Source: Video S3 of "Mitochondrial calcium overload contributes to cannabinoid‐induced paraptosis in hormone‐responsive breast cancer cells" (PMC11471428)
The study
The authors treat the human breast cancer cell line MCF7 with a fixed-ratio mixture of four plant cannabinoids (THC, CBG, CBN and CBD) and use inhibitors, stains and microscopy to find out how the mixture affects the cells.

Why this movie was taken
It is part of the tests of calcium signalling. DIDS, an inhibitor of the voltage-dependent anion channel (VDAC) of mitochondria, is given together with the cannabinoid mixture. Cells were filmed with a CytoSMART Lux2 live-cell imager. The images are greyscale transmitted light; there is no fluorescent marker. Two fields are shown side by side, presumably the mixture without DIDS and the mixture with DIDS; the panels carry no treatment labels, so which is which is not confirmed. The doses in this movie are not stated. The printed clock runs from 0 to 22 h 45 min; frames appear to be about 15 min apart (inferred). Scale bar 100 µm. The file was matched by its caption; the similar cycloheximide movie (Video S2) cannot be fully ruled out.

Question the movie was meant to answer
How do the shape and cytoplasm of the cells change over about a day, and do the two fields differ?

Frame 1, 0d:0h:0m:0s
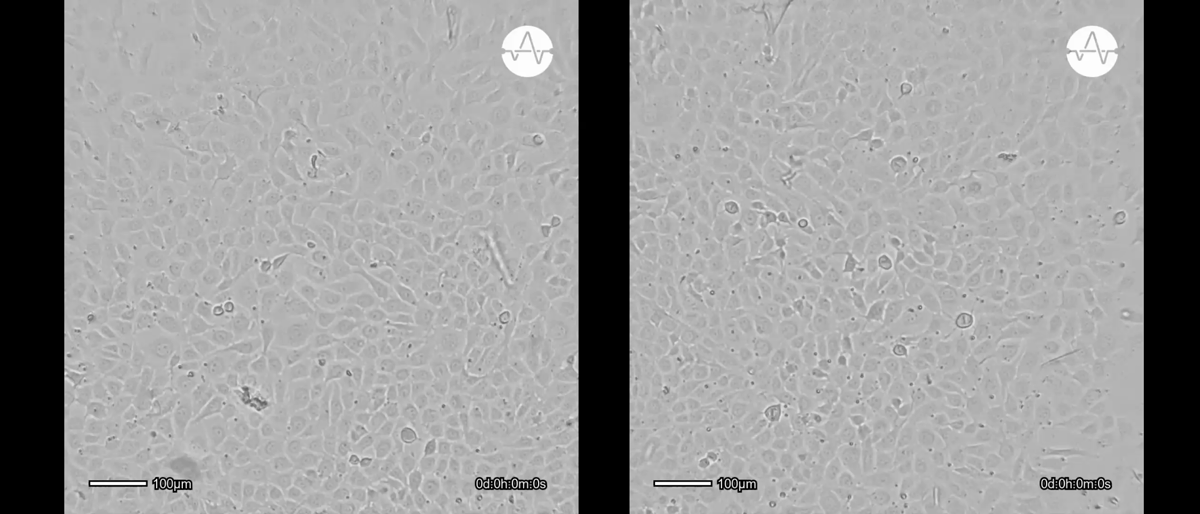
These are MCF7 breast cancer cells, an epithelial line that spreads on plastic and joins its neighbours into a sheet. Adhesions and the actin cytoskeleton hold the cells flat, while ion pumps and channels keep their volume and the volume of their organelles steady. The ER stores calcium and passes some to mitochondria at contact sites, where VDAC carries it, along with metabolites, across the outer membrane. The experiment asks whether the cannabinoid mixture needs this route to harm the cells: if it does, DIDS should soften the response. DIDS also blocks plasma-membrane anion transporters, so protection would not point to VDAC alone. In other work, calcium overload and ER stress can swell the ER and mitochondria into vacuoles, so the cytoplasm is the place to watch.

At time zero both sheets look healthy and nearly confluent. Most cells are flat and polygonal, with smooth cytoplasm, oval nuclei and visible nucleoli, and no widespread vacuoles are resolved. A few rounded, refractile cells are probably dividing or loosely attached; one touching pair in the left field may be new daughters. The right field has somewhat more rounded cells, but the two start similarly, and their treatments remain unconfirmed.

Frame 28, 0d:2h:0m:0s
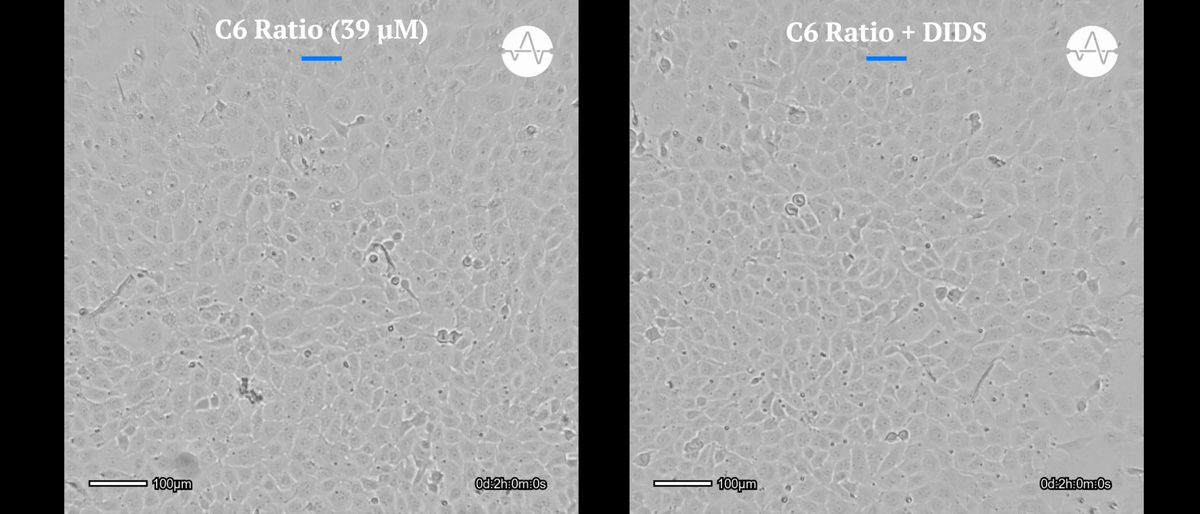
Cells in both fields keep dividing through the first two hours, so early exposure has not stopped those already committed to mitosis. The labels now identify mixture alone (39 µM) on the left and mixture plus DIDS on the right, settling the uncertainty in my earlier note and confirming this as the DIDS movie.

With DIDS, rounded cells hold a bar-like metaphase plate at 15 min and become daughter pairs by 30 min; further round cells split between 1.5 and 2 h. The mixture-only sheet also gains new pairs. Many of the rounded cells noted earlier were therefore mitotic, not dying. Their spindles and actomyosin rings evidently still work, and some daughters begin to flatten back into the sheet.

Interphase cells stay spread and joined in both fields, but a minority of mixture-only cells now carry small, clear vesicles around the nucleus, absent at 1.5 h. Organelle volume control is therefore beginning to fail in the most sensitive cells while their shape and contacts still hold. No such vesicles appear with DIDS, though with so few affected cells it is too early to judge protection.

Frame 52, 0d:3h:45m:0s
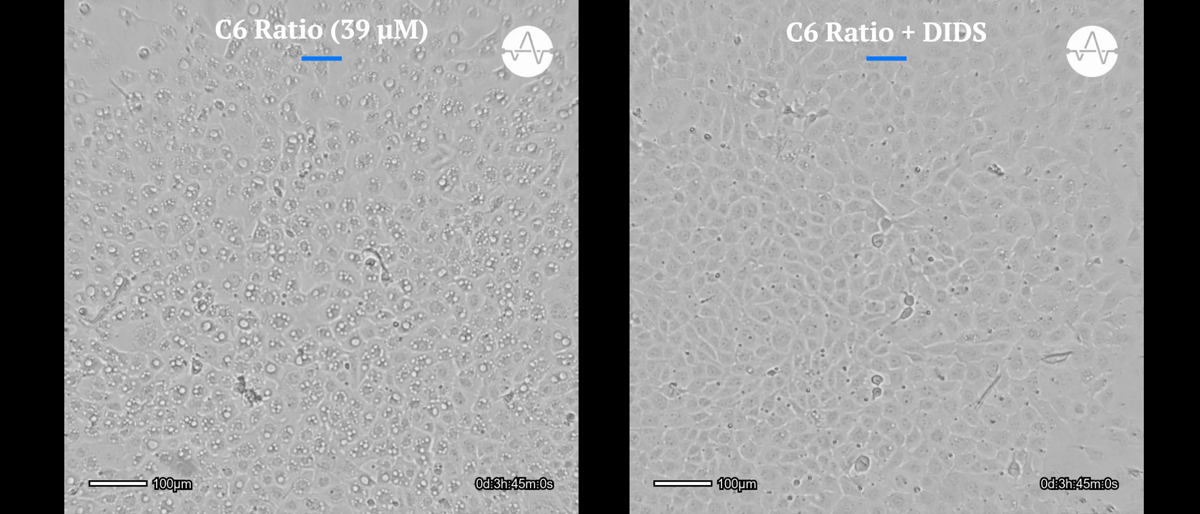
The mixture-only cells now fill with vacuoles, while DIDS keeps nearly the whole second sheet smooth. The small, clear vesicles that a minority of cells carried at 2 h surround many nuclei by 2.5 h, reach most cells by 3 to 3.5 h, and are larger and more prominent by 3.75 h, when the vesicle-bearing area is about ten times that at 2 h. A lag followed by so steep a rise suggests that cells tolerate a building disturbance until organelle volume control fails. They remain attached, so this is not yet visible lysis.

Swollen ER or mitochondria, drawing in ions and water, would fit a paraptosis-like response; in glioma cells, the large vesicles induced by cannabidiol proved to be swollen mitochondria (PMC8385407). Swollen endolysosomes or lipid droplets could look similar without a marker. Growth and fusion cannot be separated here.

DIDS-treated cells still round up, and some form probable daughter pairs, although a small patch shows fine vesicles from 3.5 h. This supports a VDAC role, but blocked chloride or bicarbonate transport could also prevent swelling. Whether protection lasts is unknown.

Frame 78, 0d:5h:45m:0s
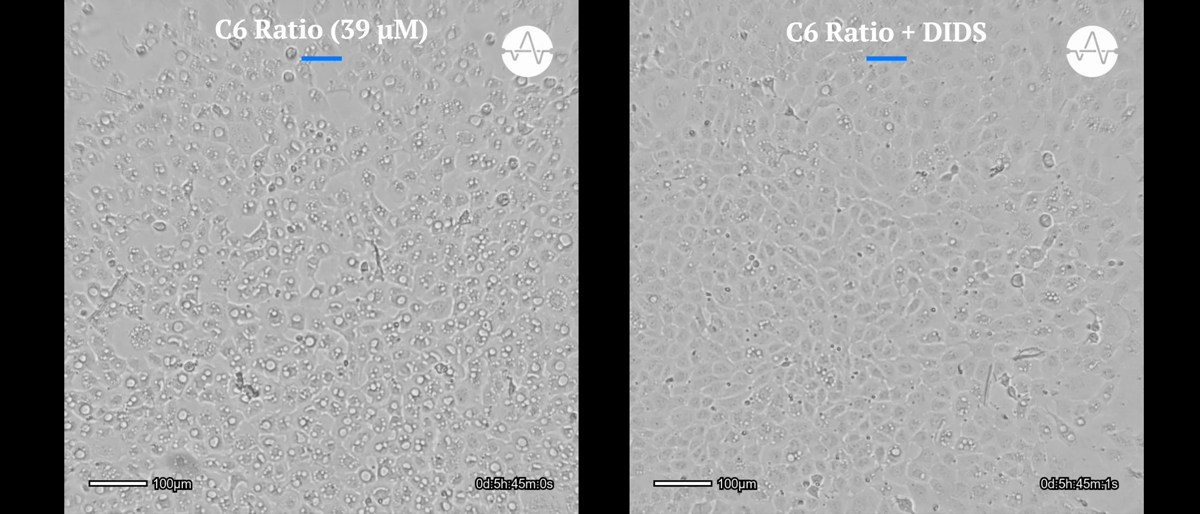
The mixture-only cells are shifting from making vacuoles to enlarging them. At 3.75 h many cells hold a ring of small vesicles around the nucleus; by 5.75 h more hold a few large ones, or a single dominant vacuole. Larger but apparently fewer compartments hint at fusion as well as water-driven swelling, though I cannot follow individual mergers. The change is gradual, unlike the earlier rapid onset. Cell edges become more distinct and smooth, thin areas open between some cell bodies, perhaps because cells are pulling in as adhesion and cytoskeletal tension change. Most stay attached, with no widespread bursting.

DIDS protection is now visibly incomplete: from about 4.5 h, scattered cells and small clusters acquire similar vesicles, while most of the sheet stays smooth. A rounded cell becomes a probable daughter pair between 4.5 and 4.75 h, so division continues. DIDS therefore delays or limits vacuolation, perhaps through partial VDAC block, or because another route bypasses it. The uneven onset suggests cells differ in their tolerance.

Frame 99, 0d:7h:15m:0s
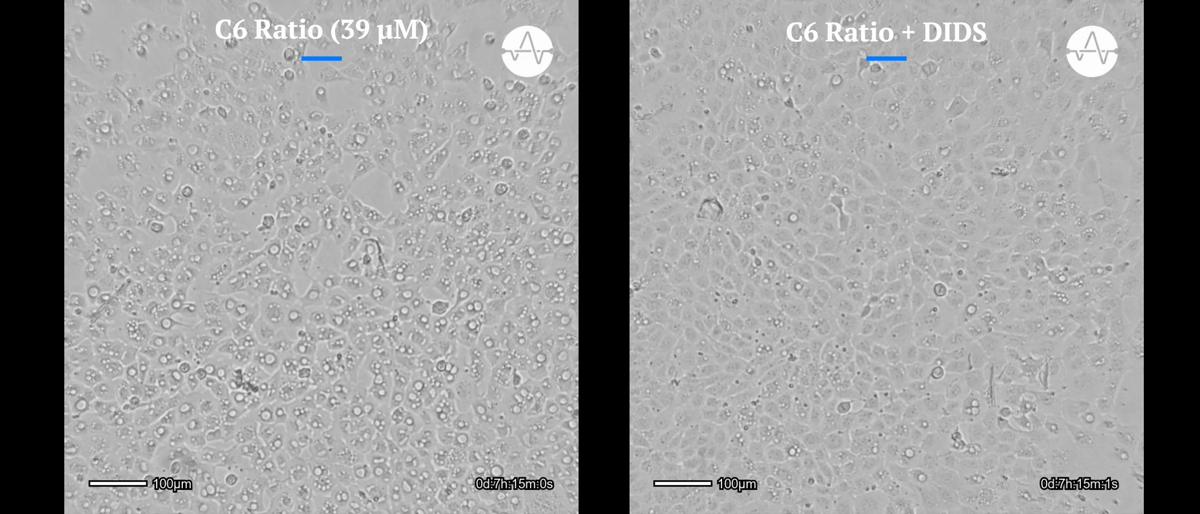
The mixture-only cells have moved from filling with vacuoles to losing their place in the sheet. The vacuoles persist but change little, as if swelling is nearing a plateau, while thin areas between cells widen and gain sharp, concave borders from about 6.5 h. Cells along these borders pull into spindle or tailed shapes, and at least one vacuole-filled cell contracts into a compact body by 7 h. This fits actomyosin tension outlasting weakening adhesions, with falling ATP or disturbed calcium as possible causes. The smooth areas could be bare plastic or very thin lamellae. Most cells remain attached and outlined, so widespread rupture has not begun.

With DIDS, the sheet stays mostly continuous and smooth, with vesicles still confined to scattered cells. Cells keep rounding up, and one round at 6.75 h looks like a probable daughter pair at 7 h. A few narrow, bright-edged bodies stay straight and stiff while turning, so they are probably crystals, perhaps precipitated compound, rather than contracted cells. So DIDS limits both vacuolation and retraction, consistent with the two being linked, though not proof that VDAC drives either.

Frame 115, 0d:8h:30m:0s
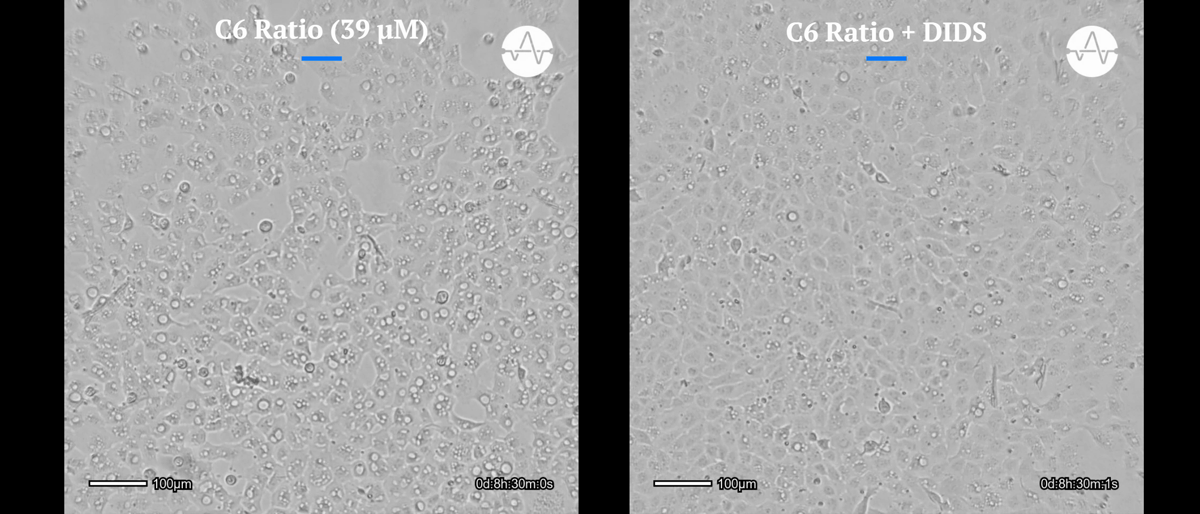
The mixture-only cells keep losing ground as a sheet while their vacuoles have stopped growing, so retraction has become the main change. Existing gaps now have sharper, more curved borders, and new clear spaces open lower in the field. Vacuole-filled cells are drawn together along these edges, as expected if cortical actomyosin keeps pulling while weakened adhesions give way.

A few cells go further: one beside a large gap changes from an irregular body at 7.25 h to a smooth sphere by 7.75 h, then stays round and undivided to 8.5 h. A second, tailed cell loses its extension and rounds up more slowly. Their irregular starting shapes suggest detachment or dying rather than normal mitosis, though delayed division is possible. Most neighbours keep intact outlines, so collapse is cell by cell.

With DIDS, most cells remain flat and joined, with vesicles still patchy. The stiff, needle-like bodies keep turning without changing shape, so they do not count as injured cells, and no comparable gaps spread through the sheet.

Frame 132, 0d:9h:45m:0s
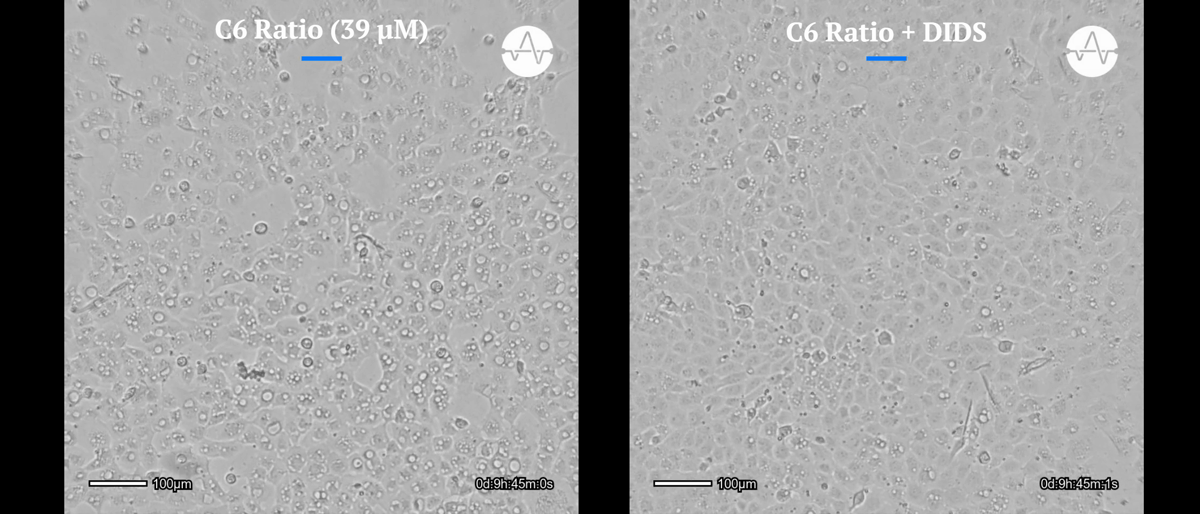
The mixture-only cells are now being lost one at a time rather than failing as a sheet: gaps change little, but single cells at the gap edges let go. A spindle-shaped cell stretched along the lower gap shortens by 9.25 h and is a small compact body by 9.75 h, as if its last adhesions yielded to cortical tension. The sphere beside the large gap is still round and undivided after about two hours, making normal mitosis less likely and arrest or dying more so. Vacuoles also pass their peak: large ones are about a third fewer than at 8.5 h, so some may be shrinking, breaking up or being lost with their cells, although thickening of contracted cells could also hide them.

With DIDS, cells still cycle. One is round at 9 h, looks like an irregular daughter pair at 9.25 h and is flattening by 9.5 h; two more round up by 9.75 h. Vesicles remain patchy with at most a slow increase, so protection is holding, though these frames cannot show that VDAC is its target.

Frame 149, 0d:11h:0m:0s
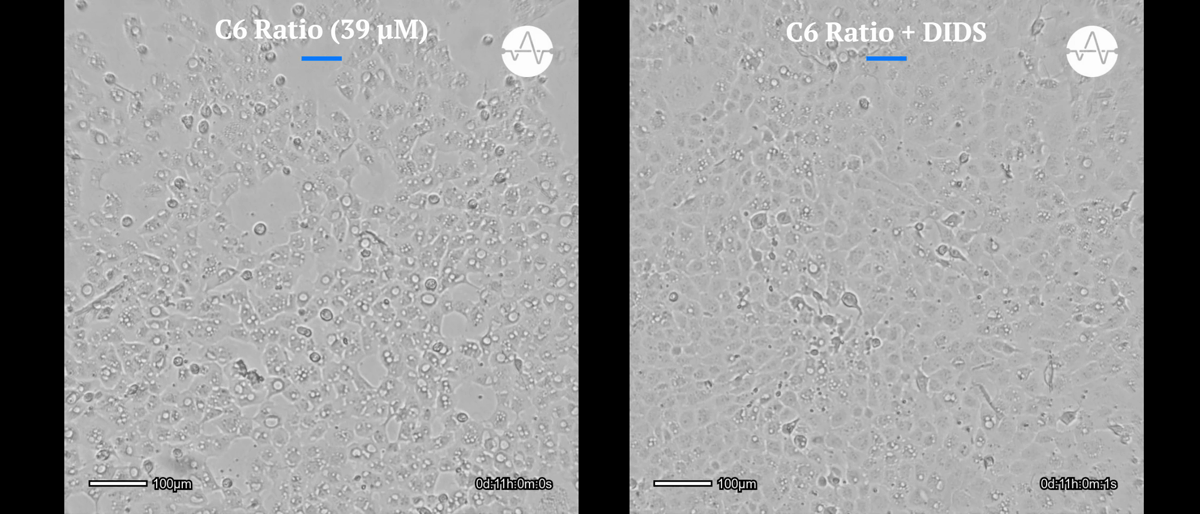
DIDS-treated cells go through a local burst of mitosis, several neighbours rounding and splitting within an hour of each other. In one patch of flat sheet, cells pull in at 10 h and two are round by 10.25 h, one still tailed. The lower one is a touching pair at 10.5 h, the upper one at 10.75 h, and a third neighbour is round by 10.5 h and paired by 11 h. Because rounding cells give up most of their spread area together, a small open space lies between them at 10.5 to 10.75 h. A second cluster, beside vesicle-rich cells, also gathers large spheres by 10.25 to 10.5 h; the tails are probably retraction fibres. Related cells reaching mitosis in step would explain the clustering. Division within 15 to 30 min of rounding implies working spindles and contractile rings. A few small, dark bodies remain, so some daughters may spread poorly or die.

Division continues elsewhere too: two cells round at 9.75 h become paired or irregular bodies and flatten by about 10.5 h. Most of the sheet stays joined.

Mixture-only cells remain vacuolated while gaps lower in the field round out into smooth arcs, consistent with continued edge tension. The isolated sphere remains undivided.

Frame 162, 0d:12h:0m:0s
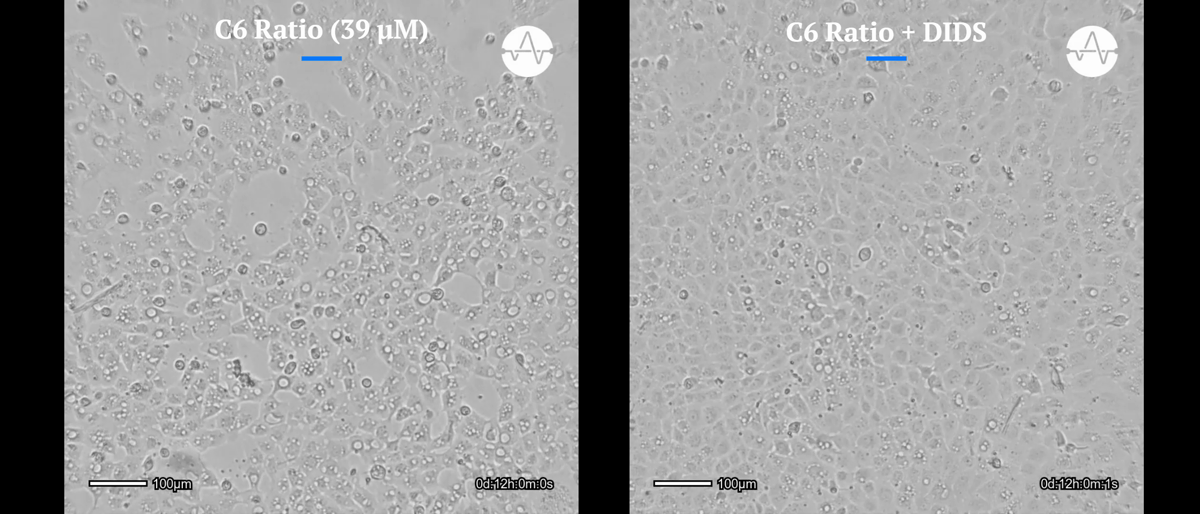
DIDS-treated cells finish the local burst of division and rebuild the sheet. In the first patch another neighbour is round at 11.25 h and a touching pair at 11.5 h; in the second, a large tailed sphere at 11 h is still round at 11.25 h and paired by 11.5 h. By 11.75 to 12 h most daughters are paler and spreading, the small opening between them has closed, and mostly flat, joined cells occupy both patches. Renewed adhesion after cytokinesis restores the tension balance, something the mixture-only sheet rarely manages around its gaps. One or two small, dark bodies persist, perhaps daughters that failed to spread, and vesicles remain patchy.

Mixture-only cells can still divide despite the heavily vacuolated sheet: one round cell at 11 h is a touching pair at 11.25 h and remains paired to 12 h, so at least some cells retain a working spindle and contractile ring, although these daughters are slow to re-spread. Loss continues alongside it. A cell along a lower gap pulls into a dark spindle by 11.5 h and is a small sphere by 12 h, probably as its last adhesions release. The isolated sphere remains undivided.

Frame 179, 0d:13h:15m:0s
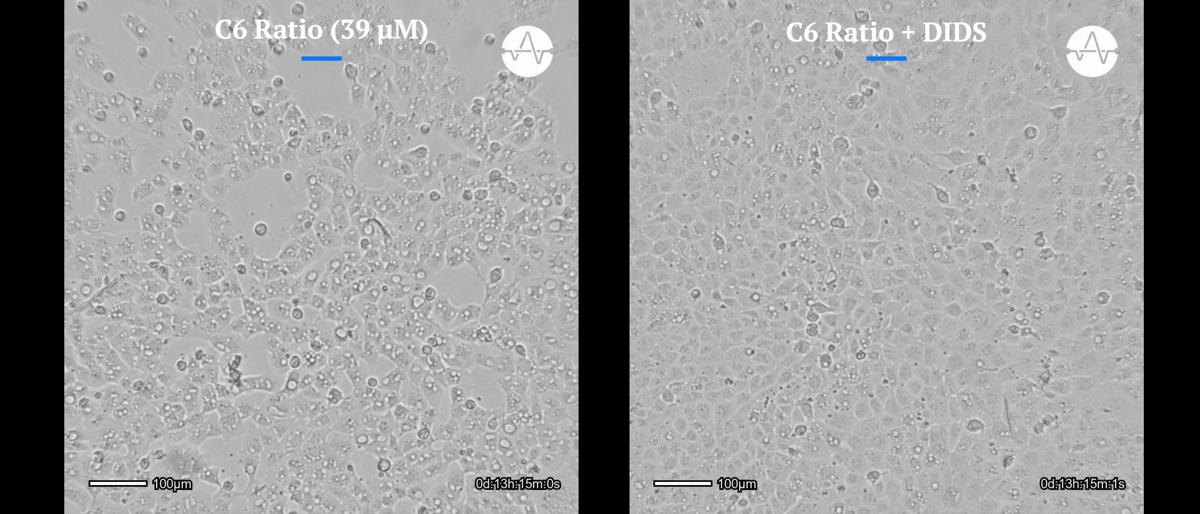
DIDS-treated cells keep passing through division, in step with an intact sheet. One cell gathers from an irregular shape at 12.25 h, is round by 12.5 to 12.75 h, and becomes a touching pair at 13 h that is still irregular at 13.25 h, as expected when a working actomyosin ring splits the cell before the daughters re-spread. A vesicle-bearing cell follows the same course, round at 12.5 to 12.75 h and a probable pair at 13 h, so modest vacuolation does not bar mitosis. Two cells already round at 12 h become narrow or irregular and largely flatten by about 12.75 h. By 13.25 h, new teardrop-shaped cells rise from flat sheet, probably entering mitosis while still tethered by retraction fibres, though stress-driven contraction is possible. Vesicles stay patchy.

Mixture-only cells remain vacuolated, but their large vacuoles are now about half as common as at 7.25 h, so swelling has passed its peak while gaps keep widening. One beside the right-hand gap draws into a refractile teardrop by 13.25 h, a shape that fits either detachment or delayed mitosis. The isolated sphere remains undivided, more consistent with arrest or dying than normal mitosis.

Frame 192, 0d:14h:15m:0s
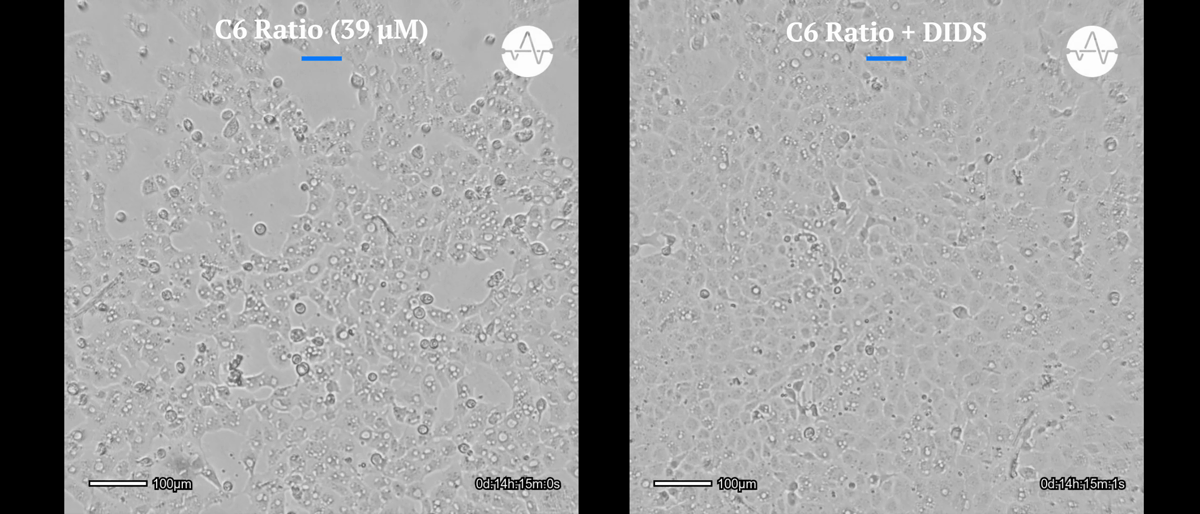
DIDS-treated cells are completing division quickly, which settles the uncertainty about several teardrop-shaped cells seen at 13.25 h. One splits into a touching pair by 13.5 h and largely flattens by 13.75 h. Another elongates into a probable pair at 13.75 h and settles by 14 h. A newly raised cell at 13.75 h becomes a tailed pair at 14 h and is spreading by 14.25 h. The tails are probably retraction fibres, adhesive tracks that hold a rounding cell and guide its daughters' re-spreading. A working spindle, cytokinesis and adhesion renewal imply adequate energy supply, though not which target DIDS protects. Not every cell fares so well: one becomes a sphere by 14 h, then an elongated body beside a small dark remnant, either division or fragmentation. Vesicles remain patchy.

Mixture-only cells stay vacuolated. The teardrop beside the right-hand gap becomes an irregular, lumpy body, so its fate is unresolved, and more rounded cells border a lower gap. The isolated sphere remains undivided.

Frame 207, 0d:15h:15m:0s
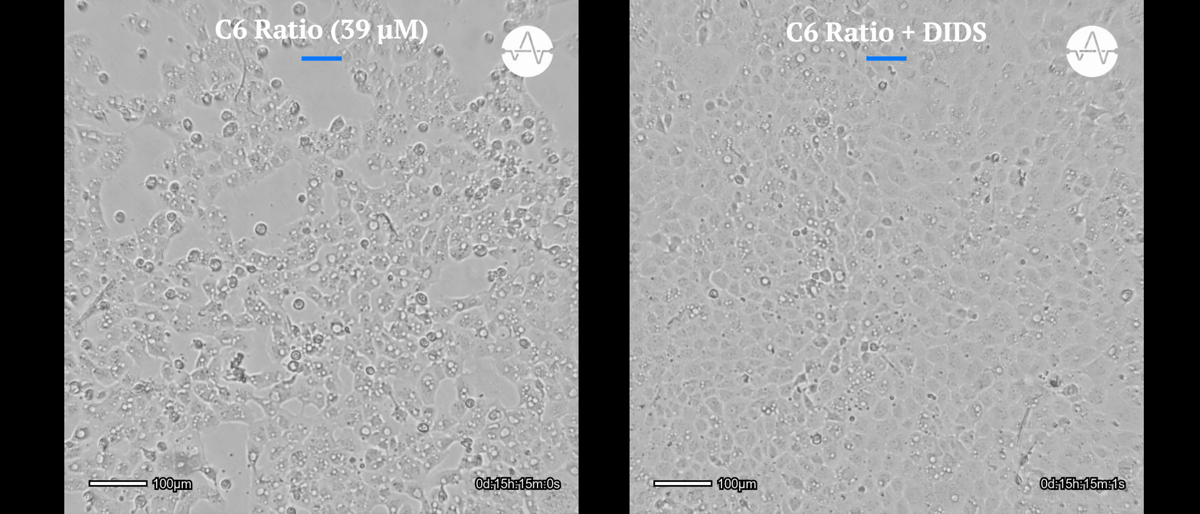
Mixture-only cells can still enter and probably complete division at 15 h, but the outcome is uneven. Beside the right-hand gap, one of two adjacent spheres becomes two small, irregular bodies by 14.75 h and largely flattens by 15 h, as expected of daughters re-spreading. A touching pair nearby stays round throughout the hour, suggesting failed adhesion renewal or dying. Two other cells rise into persistent spheres, either delayed in mitosis or detaching. The lumpy body in the gap never re-spreads, which now favours dying over division. The gap narrows slightly, so some edge cells can probably still extend, while vacuoles persist without clear growth.

DIDS-treated cells keep a continuous sheet. A rounded cell at 14.25 h looks like a pair at 14.5 h and no longer stands out at 14.75 h. Vesicle-bearing clusters remain patchy. The fields therefore differ more reliably in vacuolation and re-spreading than in whether cells can divide.

